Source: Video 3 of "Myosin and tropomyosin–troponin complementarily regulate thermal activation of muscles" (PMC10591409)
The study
The authors use a focused infrared laser (1,455 nm) to warm purified muscle proteins quickly and locally under the microscope, and test how temperature affects the interaction between thin filaments and myosin with and without calcium.

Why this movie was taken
It is one of a set at high, medium and low heating levels; this is the medium level. It is an in vitro motility assay with no cells. Thin filaments rebuilt from rabbit fast skeletal actin, tropomyosin and troponin lie on a coverslip coated with rabbit fast skeletal myosin fragments (heavy meromyosin), in relaxing solution (almost no calcium, pCa 9) with ATP. Actin is labelled with rhodamine-phalloidin, shown white; myosin is not visible. Rhodamine also dims when warmed. Single panel, 30 frames per second, about 7 s, clock in seconds at top left. Baseline 23°C; the laser is on for 2 s, focused at a point marked by a yellow circle (not seen in the first or last frame). The rise is 12, 11 and 10°C at 10, 30 and 50 µm from that point. Scale bar 10 µm.

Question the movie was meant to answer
How do the filaments behave before, during and after local heating without calcium, and does this vary across the field?

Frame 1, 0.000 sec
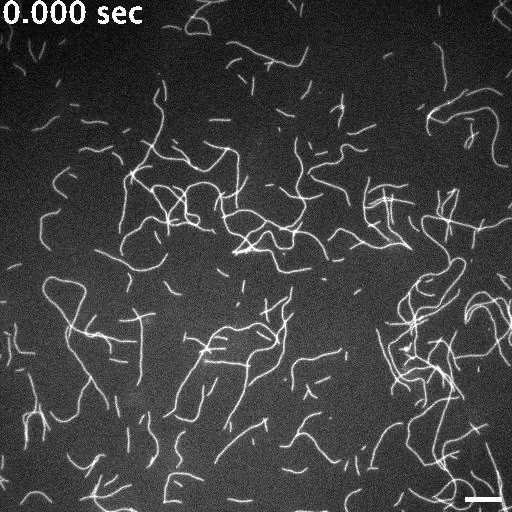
Each filament here is a rebuilt muscle thin filament: an actin polymer carrying tropomyosin along its length and troponin at regular intervals. Beneath them lies an unseen carpet of heavy meromyosin, whose heads hydrolyse ATP and, when they can bind actin productively, slide the filaments along the glass. In muscle, calcium binding to troponin lets tropomyosin shift across actin, exposing myosin sites, and strongly bound heads push it further. At pCa 9 troponin should hold tropomyosin in its blocking position, so despite abundant ATP the system should be switched off. The experiment asks whether warmth alone can loosen that block: the pulse will take filaments from 23°C to about 35°C near the focus and 33°C at 50 µm, close to mammalian body temperature.

For now the system is at baseline, unheated. Rhodamine-phalloidin shows filaments from about a micrometre to tens of micrometres long, many bent or crossing. Their crisp, in-focus contours suggest that they are held close to the surface rather than swinging freely in solution, probably through weak or sparse contacts with myosin heads. One frame cannot show whether they slide; the relaxing conditions predict that they do not, and the next frames will test this.

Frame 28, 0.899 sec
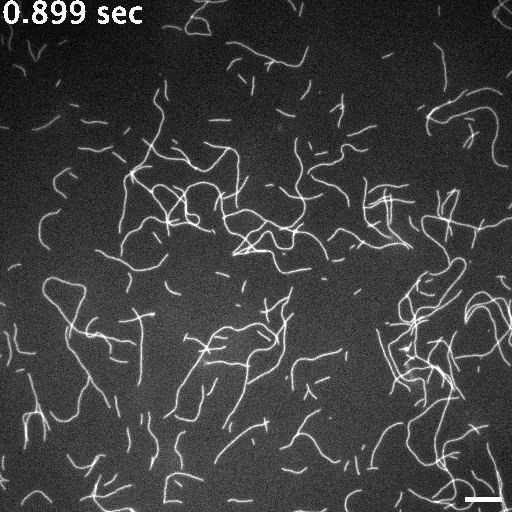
The thin filaments stay switched off through this first 0.9 s: none slides along its own axis, and the long filaments keep the same bends, crossings and loops. Fully activated filaments on fast skeletal heavy meromyosin typically move several micrometres per second near this temperature, so even modest activation should have shown. This confirms the prediction from the first frame: at 23°C and pCa 9, troponin-tropomyosin keeps enough myosin sites blocked that the heads cannot drive net movement, despite ATP.

The filaments are not rigidly glued down, however. Free ends and several short filaments pivot or wobble by a fraction of a micrometre, back and forth without a consistent direction, as expected of Brownian motion. Probably brief, weak head contacts, or a few stuck points, hold them near the surface while the segments between fluctuate. No laser marker has appeared and rhodamine has not dimmed locally, so this is still the unheated baseline.

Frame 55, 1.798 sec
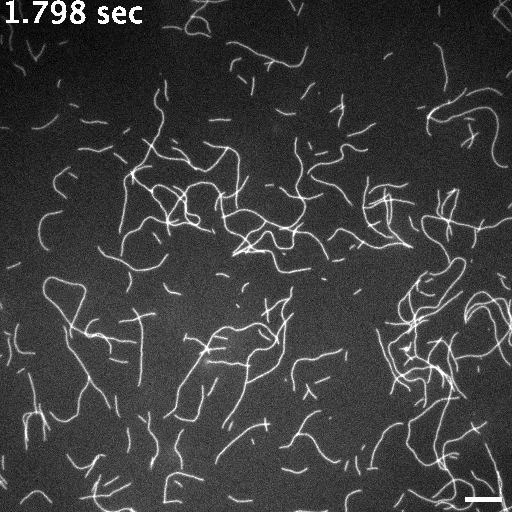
The thin filaments remain switched off: through 1.8 s at 23°C, none makes sustained progress along its own axis, and the long filaments keep their bends, loops and crossings. The short filaments are the most telling, because a few working heads would carry them clear of their starting places, yet they only pivot or flex around the same spots. Free ends of longer filaments also swing sideways by up to about a micrometre, while the neighbouring stretches hold still.

That pattern fits thermal motion between scattered attachment points better than motor-driven sliding. The attachments are probably brief, weak contacts with myosin heads, perhaps with a few lasting stuck points; the movie cannot tell these apart. There is still no laser marker or local rhodamine dimming, so heating has not begun. This steady baseline means that any directed sliding during the pulse would stand out as a response to warming rather than leftover activity.

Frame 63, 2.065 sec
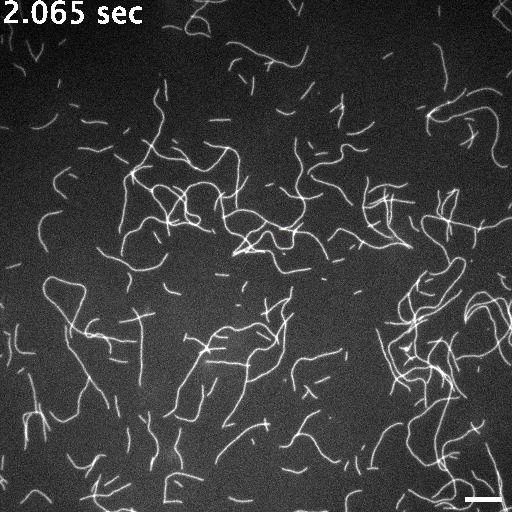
The thin filaments are still switched off at 2.07 s. Over this quarter-second none advances along its own axis, and the long filaments keep the same loops and crossings. Filaments sliding at fully activated speed would have shifted by a micrometre or more even in this short time, so troponin-tropomyosin is still denying the myosin heads productive access to actin.

The only movements are small flexings: a few short filaments tilt or straighten in place, and the loose ends of some longer ones swing sideways, as thermal motion between sparse attachments would produce. In this last frame rhodamine is about 2% fainter than one frame earlier, slightly more so near the middle of the field, which is well beyond the slow bleaching before it. The laser may have come on late in this exposure, though the marker is absent and video compression could mix neighbouring frames. Either way, the filaments have had no time to respond, so the interval extends the 23°C baseline and does not yet test whether warmth can relieve the block.

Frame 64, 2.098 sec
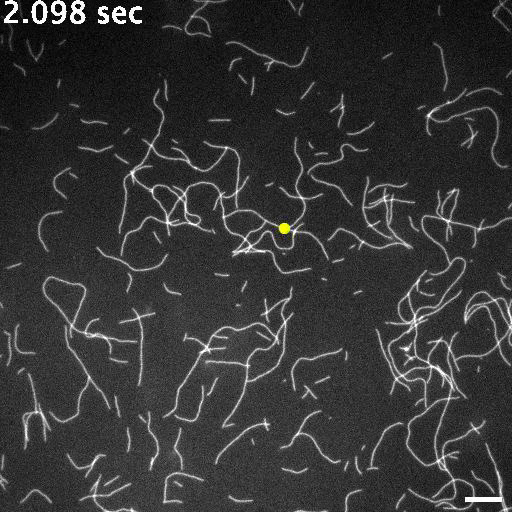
Heating has just begun: the laser marker appears over the crossing filaments near the centre, ending the 23°C baseline. Water absorbs strongly at 1,455 nm, so the filaments and myosin heads warm within tens of milliseconds. Rhodamine reports this clearly: filaments within about 30 µm of the focus lose about 14% of their brightness and those beyond 45 µm about 8-9%. So sudden a drop, graded with distance, fits warming of the dye rather than bleaching or loss of actin, and it shows that milder warming already reaches most of the field.

The thin filaments have not visibly responded. Long ones keep their loops and crossings, and short ones near the focus hold their places within the usual thermal jitter. That does not show that the block resists heat: at several micrometres per second, a filament would move only a few tenths of a micrometre in 33 ms. Tropomyosin may already be fluctuating more and ATP turnover speeding up, but neither is visible here. Sustained sliding over the next frames is the real test.

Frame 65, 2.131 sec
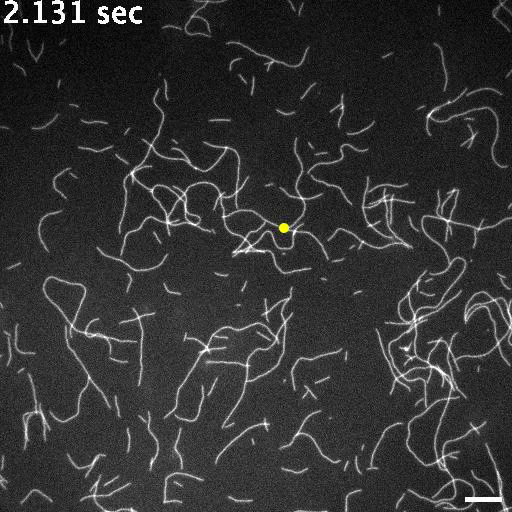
The thin filaments still show no directed response roughly 30-65 ms into the pulse, although they are already warm. Rhodamine has dimmed further, to about 19% below baseline on filaments near the focus and about 11-12% beyond 45 µm, so temperature is still climbing and is highest around the focus. The crossing filaments there keep their bends, and the tips of nearby long and short filaments stay within about the usual thermal jitter. Filaments farther out look equally stationary, so the thermal gradient has not yet produced a gradient of motion.

This frame cannot separate a persistent block from a delayed start. Warming is not complete, and even after that tropomyosin must leave its blocking position, heads must bind strongly, and enough of them must pull together to overcome any tethers. Those steps are invisible here. Even at several micrometres per second, a filament would advance only a few tenths of a micrometre per frame, so the next few frames should be more informative.

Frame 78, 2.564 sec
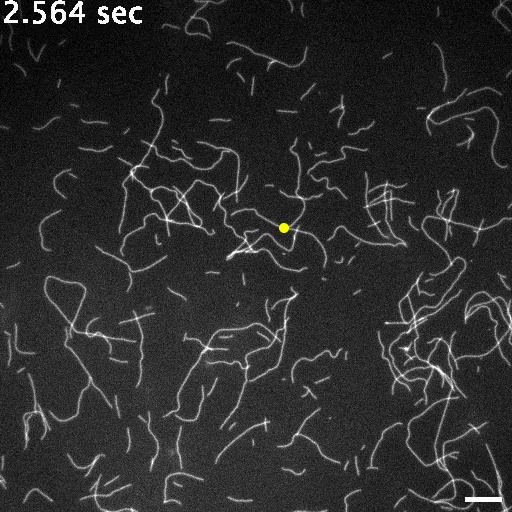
Warming has switched the thin filaments on without calcium: within about 0.1 s of the pulse starting, those around the focus begin to slide and buckle. A short filament that lay across a longer one about 20 µm from the focus moves clear of it by several micrometres, other short ones advance along their axes by about two micrometres, and the free ends of long filaments shift similarly. Different filaments head in different directions, as polarity-guided motors would drive them, so convective flow is a poor explanation.

Several long filaments, previously smooth, develop tight waves while keeping much of their course. Myosin heads are probably pushing them from behind against tethered or still-blocked stretches ahead, so activation may be uneven along each filament. Heat probably weakens troponin-tropomyosin's hold, letting some heads bind strongly and perhaps hold tropomyosin aside for others.

Waves extend to about 50 µm, where the rise is still 10°C; many filaments farther out barely change. The earlier stillness was therefore a brief delay while the dye shows temperature still rising, not a persistent block.

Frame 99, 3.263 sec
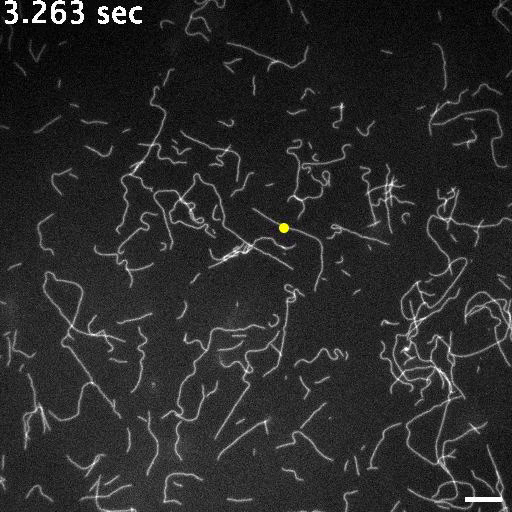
Myosin is now driving sustained sliding without calcium, so the warmed thin filaments are genuinely active and not just reacting briefly to the laser switching on. The filament running through the focus is the clearest case: both its ends advance about 6 µm along one track in 0.7 s, fairly steadily, averaging 8-9 µm/s. Drift could not make it follow its own bend like this.

Other long filaments are driven forward but blocked in front. Beside the focus and about 15-20 µm away, trailing ends advance several micrometres while the leading portions fold into hooks and small loops. Heads along the rear are probably pushing against a stuck tip or a still-blocked stretch. One long filament instead straightens, as if pulled taut between opposing heads or a tether.

New kinks now appear roughly 65 µm from the focus, beyond the earlier limit, while most filaments near the edges keep their shapes. Activation therefore weakens with distance, probably because milder warming relieves the tropomyosin block less.

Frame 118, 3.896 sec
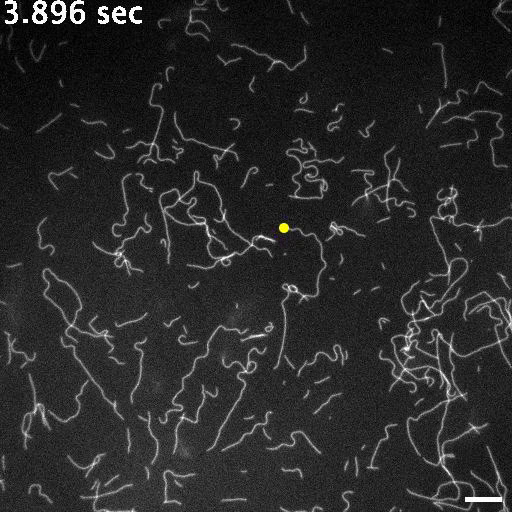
Warmed thin filaments keep sliding without calcium, so the activation lasts through 1.8 s of heating rather than fading. The rear of the filament through the focus follows its track toward the marker at about 13 µm/s, faster than its earlier average. Its front lags and turns aside, and the once-smooth middle becomes wavy. Heads must be pushing the rear faster than the front can advance, probably because of a tether or a stretch where tropomyosin still blocks.

A looped filament nearby shows the same mismatch: its tail runs in by about 7 µm while its stalled front tightens into a coil. Distance does not explain everything: near 50 µm, one short filament slides about 5 µm while another manages only 1-2 µm, and one about 61 µm out runs 6 µm at nearly 10 µm/s. Local head density, sticking, or tropomyosin state probably also matter. Farther out, many filaments stay put, so distance seems to affect how many filaments move more than how fast the movers go.

On the left, an apparently continuous filament parts at about 3.55 s. The stretch there had been doubly bright, so two overlapping filaments have probably slid apart under myosin rather than one snapping.

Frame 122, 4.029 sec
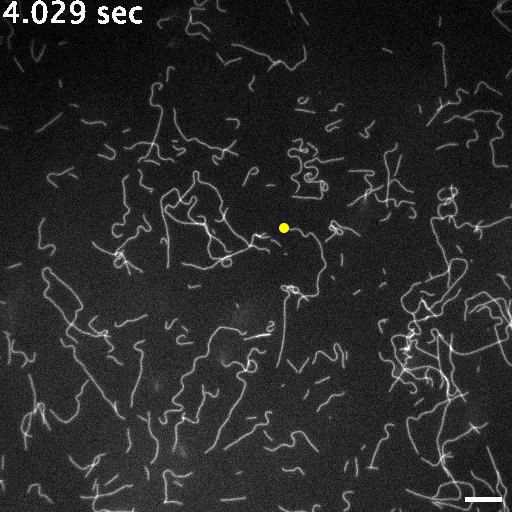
Myosin keeps driving the warmed thin filaments almost to the end of the 2 s pulse, and some that had met now separate. About 38 µm from the focus, a strongly wavy filament seems to lose its end piece, but that piece is a separate short filament that slid up and touched the wavy one's tail a few tenths of a second earlier; now the two move apart. At about 43 µm, a curved top opens where the ends of two filaments had lain against each other. Beside the focus, a short piece comes free from a doubly bright stretch, where it had overlapped a longer filament. Each gap therefore fits independent filaments, each pulled along its own polarity, passing through brief contact, and none needs actin to break.

Sliding has not faded: several short pieces and free ends advance about 1-2 µm in 0.13 s, roughly 8-15 µm/s, including one 61 µm out, and the coiled filament's tail keeps feeding in. Many filaments near the edges still barely move. Switching the laser off will test whether activation needs continuing warmth.

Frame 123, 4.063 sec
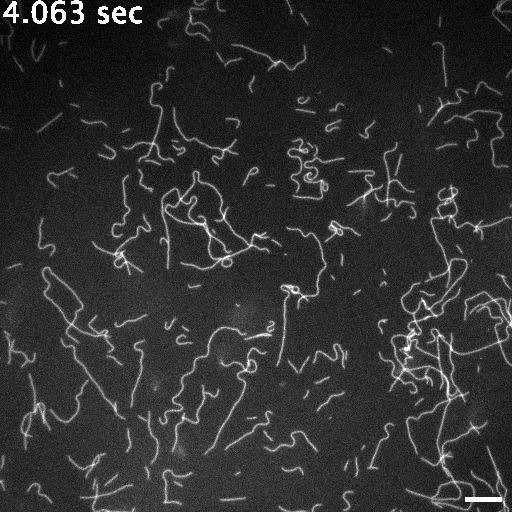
The heating pulse has just ended: the laser marker is gone, and the warmed filaments and myosin heads are cooling as heat spreads into the surrounding water and glass. Rhodamine shows it plainly, with filaments around the focus brightening by about 17% in this single frame and those beyond 60 µm by about 10%, the reverse of the dimming at onset.

Myosin has not visibly released or reshaped the filaments. Loops, coils and the gaps between parted filaments persist, and the end now exposed beside the focus was probably hidden under the marker. A few short pieces and free ends shift by at most a few tenths of a micrometre. Around the focus, the change from the last frame is still closer to that between frames of the pulse than to resting jitter, so heads were probably still driving for part of these 33 ms, though one interval cannot prove it. If cooling lets tropomyosin return to its blocking position, sliding should soon stop; if strongly bound heads can hold it aside, sliding should outlast the heat.

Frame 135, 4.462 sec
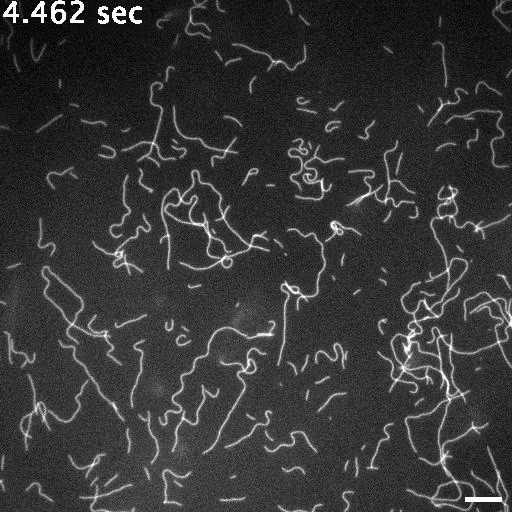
The thin filaments switch off again almost as soon as the heat is removed, so activation without calcium needs continuing warmth. At the 8-15 µm/s seen during the pulse, free ends would have advanced about 3-6 µm in this 0.4 s. Instead, the end beside the focus, the coil, the long filaments and the short runners stay in place from the first frame or two after switch-off. Slower ATP turnover at 23°C cannot explain this alone, because fully activated filaments should still slide visibly. Tropomyosin has probably returned to its blocking position as strongly bound heads detach, without those heads holding it aside for long.

What still moves is mostly short and not motor-like. A hook below the spiral opens and some short bent filaments straighten, as actin would when myosin stops pushing, helped by thermal motion. Two sharp kinks come apart, each at a point where two separate short filaments had slid into contact during heating, so touching ends are drifting apart rather than actin snapping. Elsewhere, two separate ends come to look continuous, so projected gaps and joins are weak evidence for breakage. Larger loops persist, presumably held by residual contacts.

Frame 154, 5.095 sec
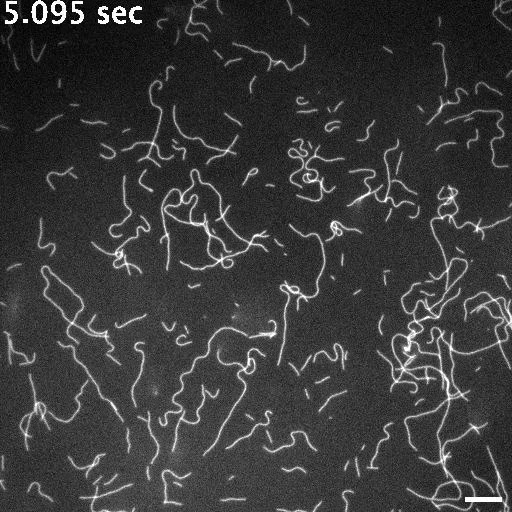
The thin filaments stay switched off for a full second after the heat, so the warm state leaves no lasting activation. At pulse speeds, free ends would have run at least 5 µm in this 0.63 s. None does, and the long filaments keep their coils and loops.

What continues is elastic recovery. A short hooked filament opens into a shallow arc over a few tenths of a second, a U-shaped one widens to a V, and another bent piece straightens. A free short filament should spring straight within tens of milliseconds in water, so brief contacts with myosin heads probably pin these and let go one at a time. The large coils, held at many points, do not recover.

Early on, a gap opens in what looked like one long filament, just behind its hooked end, and persists. The hooked part belongs to separate short filaments that slid up against the long one's tip during heating, so the contact has loosened and actin need not have snapped. Elsewhere, separate short pieces swing into contact, so apparent joins need not be real either.

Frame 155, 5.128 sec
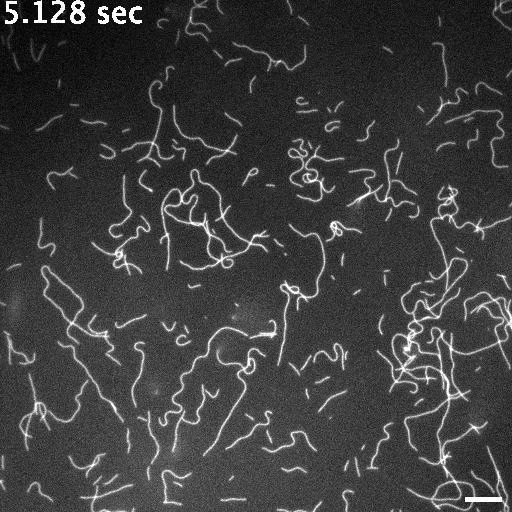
The thin filaments remain switched off about 1.1 s after the heat ended, and none moves over this 33 ms beyond thermal jitter. Long filaments keep their hooks, coils and crossings, and the short bent pieces hold the curvature they had one frame ago. A few short pieces that seemed to touch now show a slight gap, but so small a shift in one frame fits loose ends wobbling and is not evidence of breakage. The whole field turns slightly brighter, but by about the same amount between filaments as on them, so this is a change of background light and not the dye reporting further cooling.

At pulse speeds a filament would have moved only 0.3-0.5 µm in this time, so this frame alone is a weak test of arrest; it simply agrees with the stillness of the preceding second. The unchanged bends also fit the idea that residual contacts, probably with myosin heads, let go only occasionally, since unpinned short filaments should straighten about this fast.

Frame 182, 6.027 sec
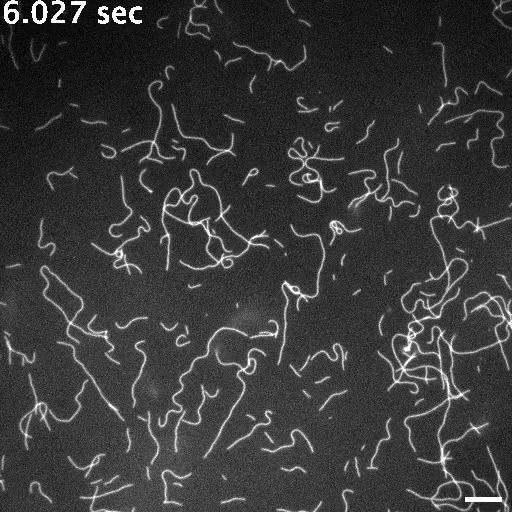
The thin filaments remain switched off nearly 2 s after the pulse, so troponin-tropomyosin probably resumes full inhibition once cooled instead of being damaged by the brief warming. At pulse speeds, free ends would have travelled 7-13 µm in this 0.9 s; none makes sustained progress along its axis, and the large loops, coils and hooks hold their places.

Loose ends and short pieces still swing by up to about a micrometre, as they did before heating. That argues against the arrest being rigor from local ATP exhaustion, which should clamp filaments more firmly. Heat-damaged heads are harder to exclude; a second pulse that restarted sliding would do so.

Elastic recovery has become sparse: a few short filaments lose a hook or bend at one end, while most bends persist. The folded shapes are therefore a record of past myosin pushing, probably preserved by residual contacts, not a sign of continuing activity.

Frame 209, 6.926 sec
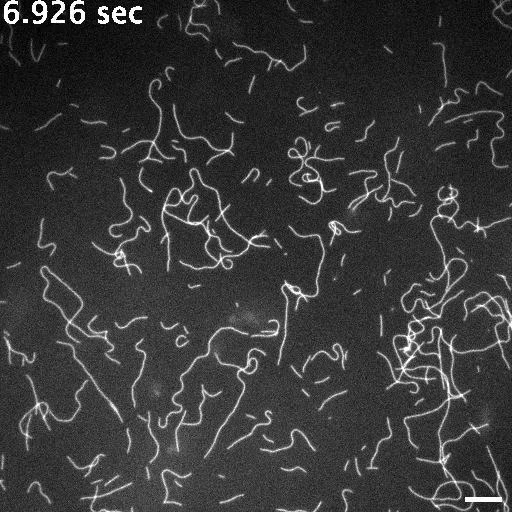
The thin filaments stay switched off until nearly 2.9 s after the heat ended. None slides along its axis in this 0.9 s, although pulse speeds would have carried free ends 7-13 µm, and the long filaments keep their coils and loops.

Small shapes still relax. A short arc about 37 µm from the focus springs nearly straight within about 0.07 s after holding its bend for more than a second; a small closed loop about 17 µm from the focus opens over some 0.2 s, and a ring-like hook at about 35 µm opens too. Abrupt release after a long hold fits stiff actin escaping a few residual contacts, probably weak myosin attachments that still turn over. Thermal swinging alone could also open a loop.

Overall, warming to roughly body temperature activated filaments without calcium, more weakly with distance, and cooling restored inhibition. The likely switch is tropomyosin's hold on actin, which the movie cannot show directly.

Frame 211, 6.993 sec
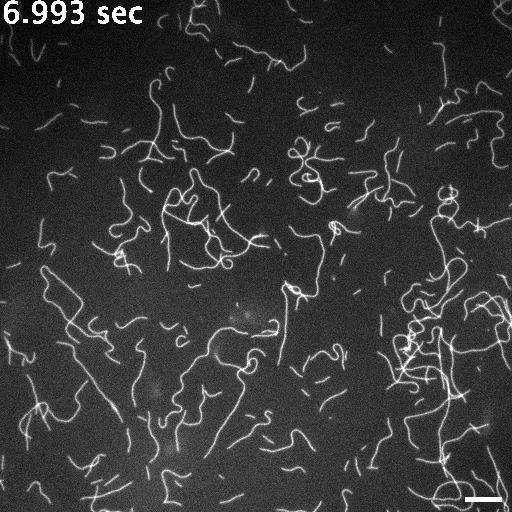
The thin filaments stay switched off to the end of the clip, 2.9 s after the heat was removed. At pulse speeds, free ends would have advanced 0.5-1 µm in these 67 ms. The long filaments instead keep their coils, loops and crossings, and short ones only tilt or flex in place. So brief an interval adds little to the arrest already seen, but nothing suggests that myosin is restarting.

The visible motion is thermal. Near the middle of the field, one loose end of a long, coiled filament blurs while the rest stays sharp, probably because that end swings up from the glass between contacts. A hazy patch nearby also changes shape from frame to frame, as unattached actin drifting out of focus above the surface would. By contrast, the sharp, motionless bends elsewhere support the view that residual contacts, probably weakly bound myosin heads or stuck points, still hold most filaments down without propelling them.

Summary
Myosin heads slide thin filaments using ATP, but at pCa 9 troponin should hold tropomyosin where it blocks productive binding. From 0 to 2.065 s, at 23°C, the filaments only jitter thermally around scattered contacts. The laser marker appears at 2.098 s and rhodamine dims at once, by about 14% near the focus and less farther out. No filament has clearly moved by 2.131 s, but within about 0.1 s of onset filaments around the focus slide and buckle without calcium. They keep moving until about 4.03 s, at roughly 8-15 µm/s for the ends of long filaments and mostly 3-10 µm/s for short ones. Sliding in different directions along the filaments' own axes points to motors rather than flow. Where the front stalls, myosin pushes the rear into waves, hooks and coils. Apparent breaks can be explained by separate filaments meeting and parting. Sliding stops within a frame or two of switch-off (marker gone at 4.063 s), and only thermal motion and slow unbending continue to 6.993 s. Heat probably weakens tropomyosin's hold, helped by strongly bound heads, and cooling restores it; partial detachment of troponin-tropomyosin from actin has been proposed (PMC7179743). The movie shows the motion, not the tropomyosin shift.

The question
The movie answers the before-during-after part clearly: filaments do not slide before heating (0-2.065 s), slide or buckle during it (from about 2.2 s to 4.029 s) and stop afterwards (4.462-6.993 s). It answers the spatial part only partly. By the end of the pulse, about 30-40% of filament length within 45 µm of the focus has left its original path, about 13% at 45-60 µm and under 10% farther out. But neighbours at similar distances differ, tangles and tethers hide true speeds, and temperature is given only to 50 µm, where the rise is still 10°C. A temperature threshold therefore cannot be read from it. Without bare-actin or calcium-activated controls in this movie, the degree of activation and the role of troponin-tropomyosin remain inferred.

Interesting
1. Filaments are activated unevenly along their length: rears advance while fronts stall and coil (3.263-3.896 s). Tropomyosin may release in patches, or fronts may simply be tethered. I am confident of the mismatch, unsure of its cause. Heating bare actin and fully calcium-activated filaments at several myosin densities would help: buckling specific to calcium-free thin filaments would favour patches.

2. The share of filaments that move falls steeply beyond about 45 µm, although the temperature rise drops only from 12 to 10°C over the first 50 µm; yet one short filament 61 µm out still runs at nearly 10 µm/s (3.263-3.896 s). Activation may be switch-like, as cooperative binding of heads would make it, with temperature setting how many filaments switch on. Confidence is moderate, because few filaments can be followed at each distance and tethering varies. Heating the whole field evenly in small steps between about 31 and 36°C, and scoring both the moving fraction and speed, would test this.

3. Short filaments hold bends for a second or more after sliding stops, then some spring open abruptly (4.462-6.926 s). Contacts too weak or few to propel may still pin them. I am fairly sure of the delay, less sure that myosin is responsible. Varying ionic strength or ATP, or adding a myosin inhibitor, should change release times if so.

